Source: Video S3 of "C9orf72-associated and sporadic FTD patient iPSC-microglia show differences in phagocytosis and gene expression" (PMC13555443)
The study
The authors make microglia from human induced pluripotent stem cells of healthy donors and of patients with behavioural variant frontotemporal dementia, either sporadic or carrying the C9orf72 repeat expansion, and compare their pathology, function and gene expression.

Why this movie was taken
It is one of a series of phagocytosis assays, one per cell line, with or without 24 h of prior serum starvation. This one is probably healthy-control line Con_2, not starved. Cells are in serum-free medium with zymosan-coupled pH-sensitive particles (62.5 µg/ml), which fluoresce more strongly in acidic surroundings. Single panel: brightfield (grey) with the particle fluorescence overlaid in red-orange. IncuCyte S3, 20x objective, one image every 30 min; printed clock 0 to 7 h. Scale bar 200 µm; field 0.53 x 0.40 mm.

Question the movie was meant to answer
Do the cells take up the particles, and how do the red signal and the cells' appearance behave over time?

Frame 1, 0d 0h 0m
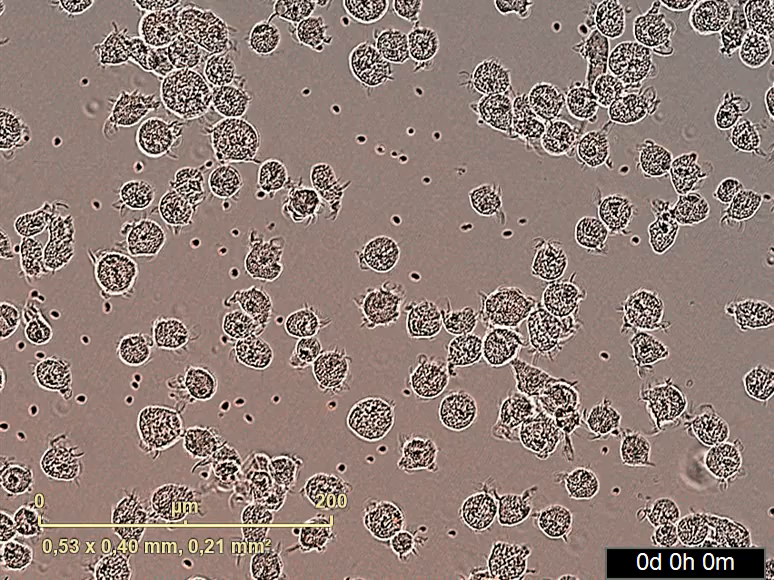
These are human iPSC-derived microglia, the brain's resident phagocytes, sharing a dish with zymosan particles, which are fragments of yeast cell wall. In mouse macrophages zymosan's β-glucan is taken up mainly through Dectin-1: cells lacking it lose over 95% of uptake, whereas complement receptor 3 gathers at the forming cup but is not needed (PMC2583056). TLR2 adds inflammatory signalling rather than uptake (PMC1065330). With no serum to supply opsonins, direct recognition probably dominates here too. Receptor engagement drives actin to push membrane around the particle, and the sealed phagosome then fuses with endosomes and lysosomes while the V-ATPase pumps in protons. Because the particles fluoresce more strongly in acid, their signal reports delivery into an acidified compartment, a step later than binding or engulfment.

At time zero that pathway has yet to yield a clear signal. Several tens of particles, compact dark bodies about 3–4 µm across, lie free between the cells, and the microglia show no distinct fluorescent phagosomes, only a faint tint shared with the background. The cells are mostly round, about 20–35 µm wide, granular, and single or in small clusters. Many carry fine spikes and ruffle-like folds, which suggest active cortical actin and could help them catch particles. A few particles lie against cell edges, but one image cannot separate binding from chance contact. The rounded shape may reflect weak spreading, perhaps after recent handling.

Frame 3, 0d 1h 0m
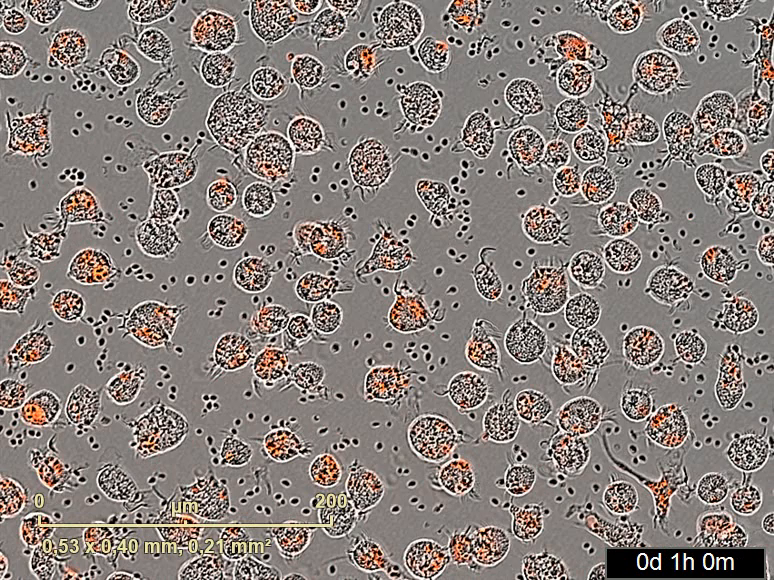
The microglia are now engulfing zymosan and acidifying it. Distinct fluorescent spots already appear inside about half of the cells by 30 min, and by 1h roughly four in five carry some, with many brighter and more extensive. Nearly all particles still outside stay dark, so the signal mainly reports phagosomes whose V-ATPase has lowered their pH. Half an hour fits the minutes-scale maturation known in other macrophages.

Particle supply rose too: free particles increased several-fold within the first half hour and were still abundant at 1h. Most were therefore probably still sinking at time zero, and part of the delay is delivery rather than slow uptake.

Loading is uneven. Some cells are packed, others almost empty, perhaps reflecting chance encounters, receptor levels or maturation state. In several loaded cells the signal gathers on one side, possibly where phagosomes move along microtubules toward lysosomes near the nucleus.

Most cells remain round and spiky, but a few are angular, and one brightly loaded cell extends a long process, suggesting renewed adhesion and actin remodelling.

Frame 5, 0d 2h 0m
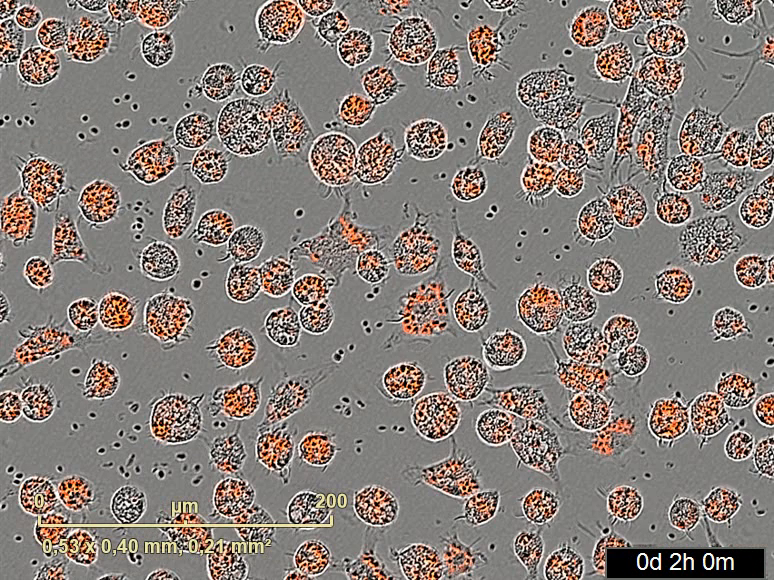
The microglia are clearing the zymosan faster than new particles arrive. Free particles are visibly sparser by 1h 30m and scarcer still by 2h, while nearly every cell now carries signal, usually more than before. Loss outside together with gain inside points to continued engulfment, although further acidification of phagosomes formed earlier probably adds to the brightness.

In many cells the signal now fills most of the cell body, as expected if phagosomes accumulate from contacts all around the surface. That weakens my earlier idea of gathering near the nucleus as a general pattern, though one large cell keeps its signal along one edge throughout. A few cells remain nearly empty even with particles nearby, so encounter chance alone may not explain the unevenness.

More cells are also spreading. Several have flattened, lost their bright rim and extended thin sheets or long processes, supporting renewed adhesion. Zymosan signalling could promote this, but so could settling after handling; flat, loaded cells show that spreading and a phagosome load can coexist.

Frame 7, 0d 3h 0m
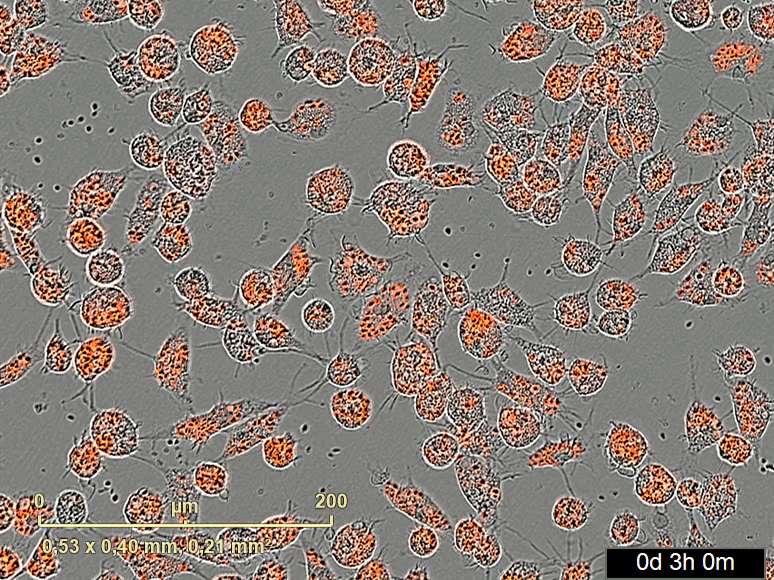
The microglia are changing from round, weakly attached cells into spread ones while they take up and acidify most of the remaining zymosan. Free particles thin by 2h 30m and fall to about half their 2h number by 3h, with most of the remainder in gaps between cells. Signal across the field meanwhile grows by about a third, and the brightly fluorescent area by about half. Particles were therefore still reaching acidified phagosomes, although further acidification of earlier ones could add. The growth slows within the hour, and encounters are probably becoming limiting. Fluorescence cannot tell us whether zymosan is being digested.

Many loaded cells are now flat, angular or spindle-shaped, with long thin processes that often reach neighbours. This implies integrin-based adhesion and actin-driven protrusion, with microtubules probably supporting the longer extensions. The cells reach outward more than they travel: between 2h 30m and 3h cells, free particles and debris move together by about 34 µm, a shift of the imaged field, and most cells otherwise keep their places. In some flattened cells, phagosomes surround a clearer centre, probably the nucleus, so their distribution partly reflects where the cytoplasm has room. Other cells stay round, showing that spreading is not synchronous.

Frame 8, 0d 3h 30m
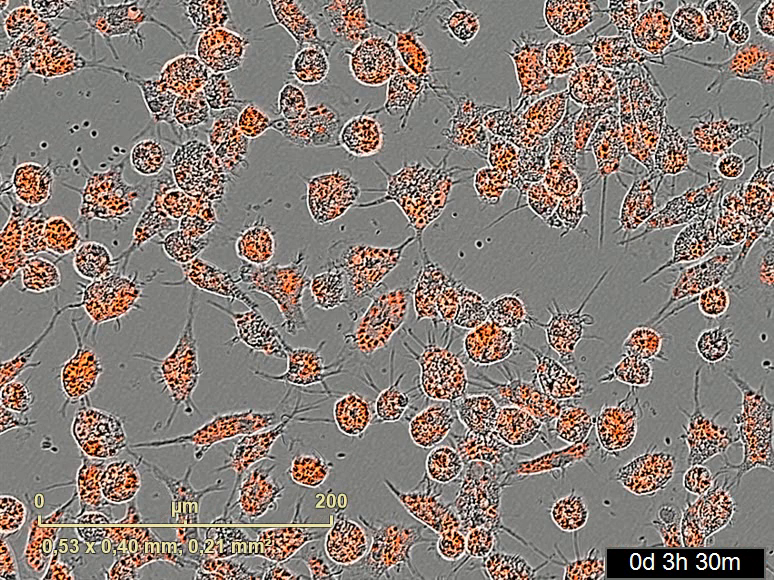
The microglia continue to polarise and explore while their phagosome load changes little. One loaded cell that was a blunt spindle at 3h is now diamond-shaped, with a long tapering process at one end, and its elongated neighbour now has a long, thin tail. Such shapes fit protrusion at one end, but a trailing process left by slow detachment would look similar, and the direction of travel is unclear at this frame interval. Several cells now line up end to end through processes, perhaps by contact guidance or chance meeting.

Some of the few remaining particles near cells have disappeared, while a group in a cell-free gap persists. This supports encounter-limited uptake, although cells moving over particles could also hide them. Signal stays near its 3h level and remains uneven between cells, so the acidified load is probably near a plateau. Heavily loaded cells still change shape, so their load has not visibly disabled their cytoskeleton.

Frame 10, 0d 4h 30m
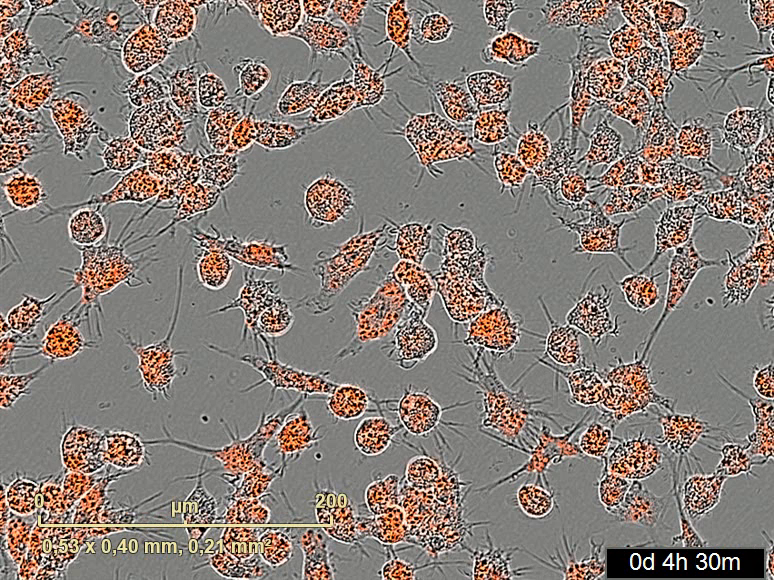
The microglia have shifted from bulk uptake to searching out the last zymosan, and cell movement now largely decides what gets cleared. The particle group that persisted in a cell-free gap is still mostly there at 4h; by 4h 30m nearly all of it is gone and a spiky, loaded cell occupies that area. This supports encounter-limited uptake, though the cell could be covering some particles. Contact may not suffice: one dark particle remains free throughout, although an isolated cell's short process lay close to it at 3h 30m.

That isolated cell narrows into a spindle by 4h, then its body compacts and the process nearest the particle shortens, while the opposite one persists as a thin strand about 50 µm long. Actomyosin contraction with uneven detachment could explain this, so spreading is reversible. Elsewhere, a long process now meets a round neighbour. Overall signal holds near its plateau, showing no obvious loss of acidified cargo.

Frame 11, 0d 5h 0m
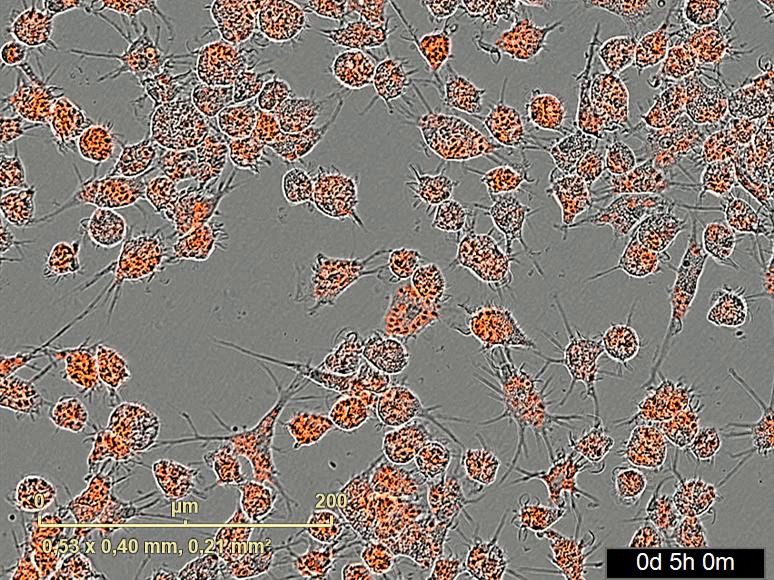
The microglia now mainly rearrange and regroup around a stable cargo. One heavily loaded cell has become more compact and has advanced about 10–15 µm beyond a small shift of the whole field, while the short processes behind it now form strands running tens of micrometres back to a neighbour. Here the direction of travel is clear, so these strands are probably trailing adhesions drawn out as actomyosin pulls the body forward, although the neighbour could contribute part of the longest one.

The isolated cell has left its site, probably to join the loaded cells nearby, but a 30 min gap prevents certain tracking. Other cells gather around the elongated cell in the centre and in a large aggregate below it. Adhesion or a shared attractant could explain this, as could chance collisions.

What is probably the persistent free zymosan particle now lies against a branched cell's process, still dark. It has moved about 12 µm relative to the dish, so it is only loosely held; drift or a pulling protrusion could have brought it there. Contact has not yet led to visible acidification. Overall signal stays near its plateau.

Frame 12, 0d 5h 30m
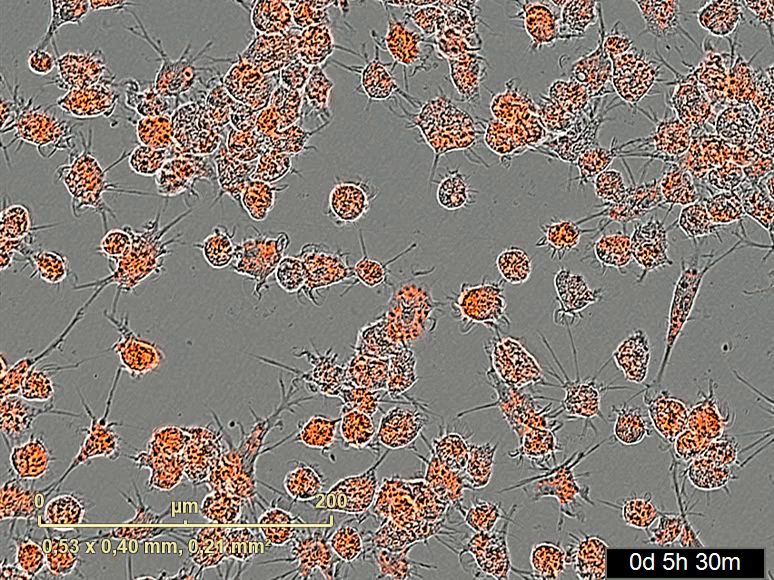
The microglia keep regrouping around a stable acidified load, and contacts now form and break within 30 min. The heavily loaded cell that advanced earlier stays in place and looks broader and spikier, with a round cell pressed against it. Its long strand still reaches the neighbouring group, now beaded, so the connection outlasts active advance. Below it, two loaded cells sit apart, joined by a strand about 35–40 µm long. They may be the former touching pair, drawn apart while a membrane tether remained, but identity is uncertain.

Separate cells have also collected beside the branched cell, whose long sideways process is gone, probably by retraction. Compact groups elsewhere suggest that cell–cell adhesion is competing with spreading.

The dark free particle remains beside this cell's fine protrusions, unacidified. Failed recognition or non-zymosan debris could explain that; firm attachment to the dish is less likely, because the particle shifted over the dish before reaching this cell. Overall signal shows no clear rise or loss, consistent with retained cargo and nearly exhausted supply.

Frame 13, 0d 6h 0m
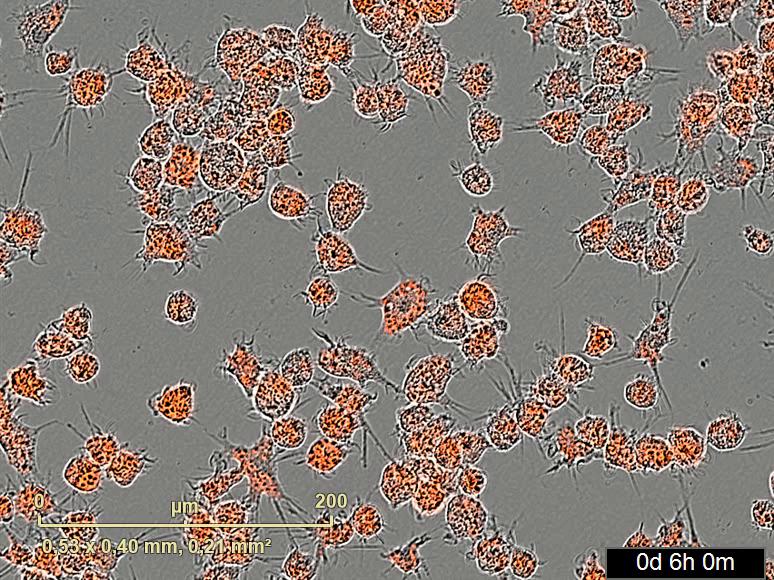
The microglia are pulling in their long processes across the field while holding their acidified cargo. The total length of thin processes roughly halves within this half hour, and many cells now show only short spikes, which fits actomyosin contraction and release of adhesions. The beaded strand and the tether between the two loaded cells are both gone. One of that pair is probably the compact triangular cell now standing alone. If so, it moved about 40 µm in 30 min, which suggests that a tether can snap or retract without leaving the cell stranded. The spiky cell that held the beaded strand has left its place and may have joined the large aggregate nearby.

Regrouping goes both ways: the flat cell with phagosomes around a clear centre has drawn away from its former cluster, while other loaded cells form a row. This favours transient adhesion over steady clumping. The spindle-shaped cell probably shortened and broadened its body while keeping long processes, so retraction is not universal.

The persistent dark particle can no longer be made out beside the branched cell; uptake, displacement or concealment are all possible. Overall signal stays near its plateau.

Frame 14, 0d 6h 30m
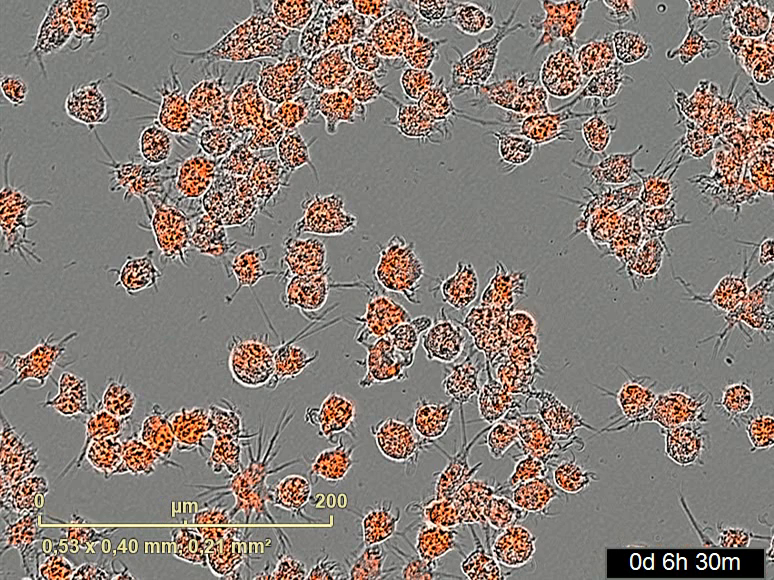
The microglia are still reshaping and regrouping without visibly losing their acidified cargo. What is probably the branched cell, still broadly spread at 6h, has drawn in its body, leaving straight fibres up to about 40 µm long fanning outward. These are probably retraction fibres: actomyosin pulls in the cell body while old adhesions hold thin strands to the dish, although new protrusions could contribute. Elsewhere, a large flat cell with a long tapering process borders the upper cluster, so contraction is not universal.

The earlier row of loaded cells has dispersed, a new row of brightly loaded cells lies beside the fanning cell, and a dense column has formed near the centre. Most cells moved too far to be matched individually, so how each group formed is uncertain, but the turnover again favours transient adhesion.

The dark particle that lay beside the branched cell cannot be identified. A dark knob sits on the short process of another cell about 90 µm away, but this could be a captured particle or simply the process tip. In a gap near the spindle cell's former place, another particle stays free and dark; it has probably wandered about 15–20 µm per half hour, so passive drift alone can carry particles to or from cells. A few cells remain weakly loaded, while overall signal stays near its plateau.

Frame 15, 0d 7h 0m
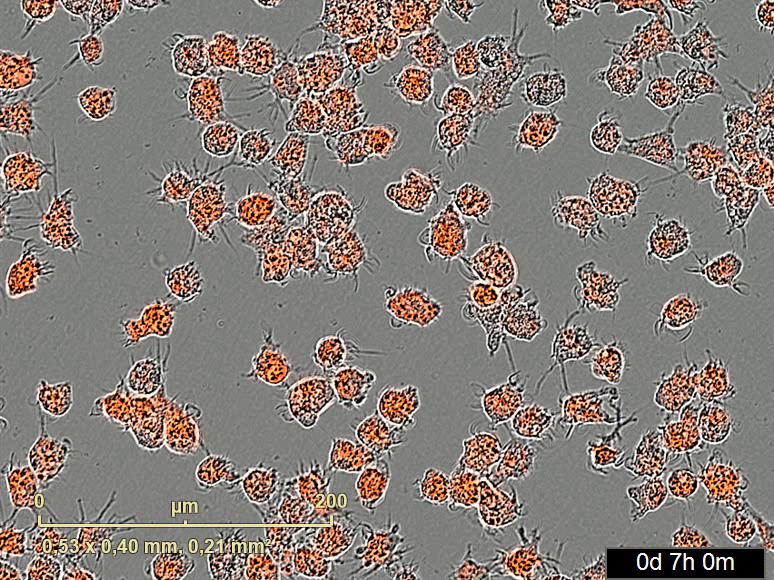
The microglia end the movie as mobile, mostly compact phagocytes that still hold their acidified cargo. The dense column near the centre has opened into smaller groups and single cells, and the row of brightly loaded cells has drawn into a tight cluster, further evidence that contacts are transient. The fan of long fibres is gone; a compact, spiky cell near that site may be the same cell with its fibres withdrawn, but identity is uncertain. The imaged field itself shifts by about 33 µm here, so not all apparent displacement is migration, and passive drift of weakly attached cells could add. Even allowing for the shift, many cells cannot be matched with confidence.

Many cells are round, with short spikes and curled folds that suggest active cortical actin. A few remain flat with tapering processes, so the earlier spreading was not a lasting, uniform transition.

Free zymosan is nearly absent, while signal remains uneven and near its plateau. Over seven hours, then, the cells took up and acidified the particles, then retained the signal without obvious widespread lysis; digestion remains untested.

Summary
These microglia bind zymosan, probably through Dectin-1, engulf it by actin-driven membrane extension, and acidify the phagosome with V-ATPase proton pumps. The pH-sensitive signal reports the last step. At 0h the cells are mostly round and spiky, without distinct fluorescent phagosomes. Fluorescent spots appear in about half of the cells by 30 min and in roughly four in five by 1h, while free particles multiply, probably by sinking. By 2h nearly every cell carries signal and free zymosan is falling. Signal still grows by about a third to 3h, when free zymosan is scarce, then stays near a plateau to 7h. Dwindling supply probably contributes, but in two other movies of the series signal levels off while many free particles remain, so uptake capacity or overlay saturation could also set the plateau.

Meanwhile the cells change shape. Many flatten by 3h, and their long thin processes keep increasing to a peak at about 4h 30m to 5h 30m. Between 5h 30m and 6h total process length roughly halves; cells regroup and separate, and by 7h most are compact, still loaded and still spiky.

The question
Yes, the cells take up the particles. Uptake and acidification are answered clearly: signal is absent as distinct spots at 0h, widespread by 1h, in nearly all cells by 2h, and near a plateau from 3h to 7h, while free particles largely vanish and those outside stay dark. Appearance is also answered: round at 0h, many flat at 3h to 4h 30m, longest processes at about 5h, mostly compact at 7h.

The answer is partial for mechanism and rate. Brightness mixes particle number with pH, digestion is not reported, and there is no particle-free or uptake-blocked control here. The imaged field shifts by up to about 34 µm between images, so speeds need correction for it. One line alone cannot show any effect of disease or serum starvation.

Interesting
1. Process growth follows uptake and then reverses sharply. Zymosan signalling may drive it and fade as supply ends, but settling or serum-free medium could do the same. In one other movie of the series, where free particles never ran out, long processes stayed abundant to 7h; that fits, but its line, condition and cell density may differ. The change is clear; its cause is uncertain. Test particle-free wells, inert beads, and a second zymosan dose at 5h.

2. Loading stays uneven, and a few cells remain weakly loaded although particles lay nearby early on. Receptor level, maturation state or weak acidification could explain this. I am fairly sure of the unevenness, not its cause. Combine a pH-insensitive zymosan label with Dectin-1 staining, then sort high and low cells for RNA sequencing.

3. Cells form groups and long strands that often disappear within 30 to 60 min. These may be retraction fibres, membrane tethers or possibly tunnelling nanotubes; drift may contribute to regrouping. I am confident of the turnover and unsure of the structures. Image membrane and actin labels every minute, and mix differently labelled loaded and unloaded cells to test cargo transfer.

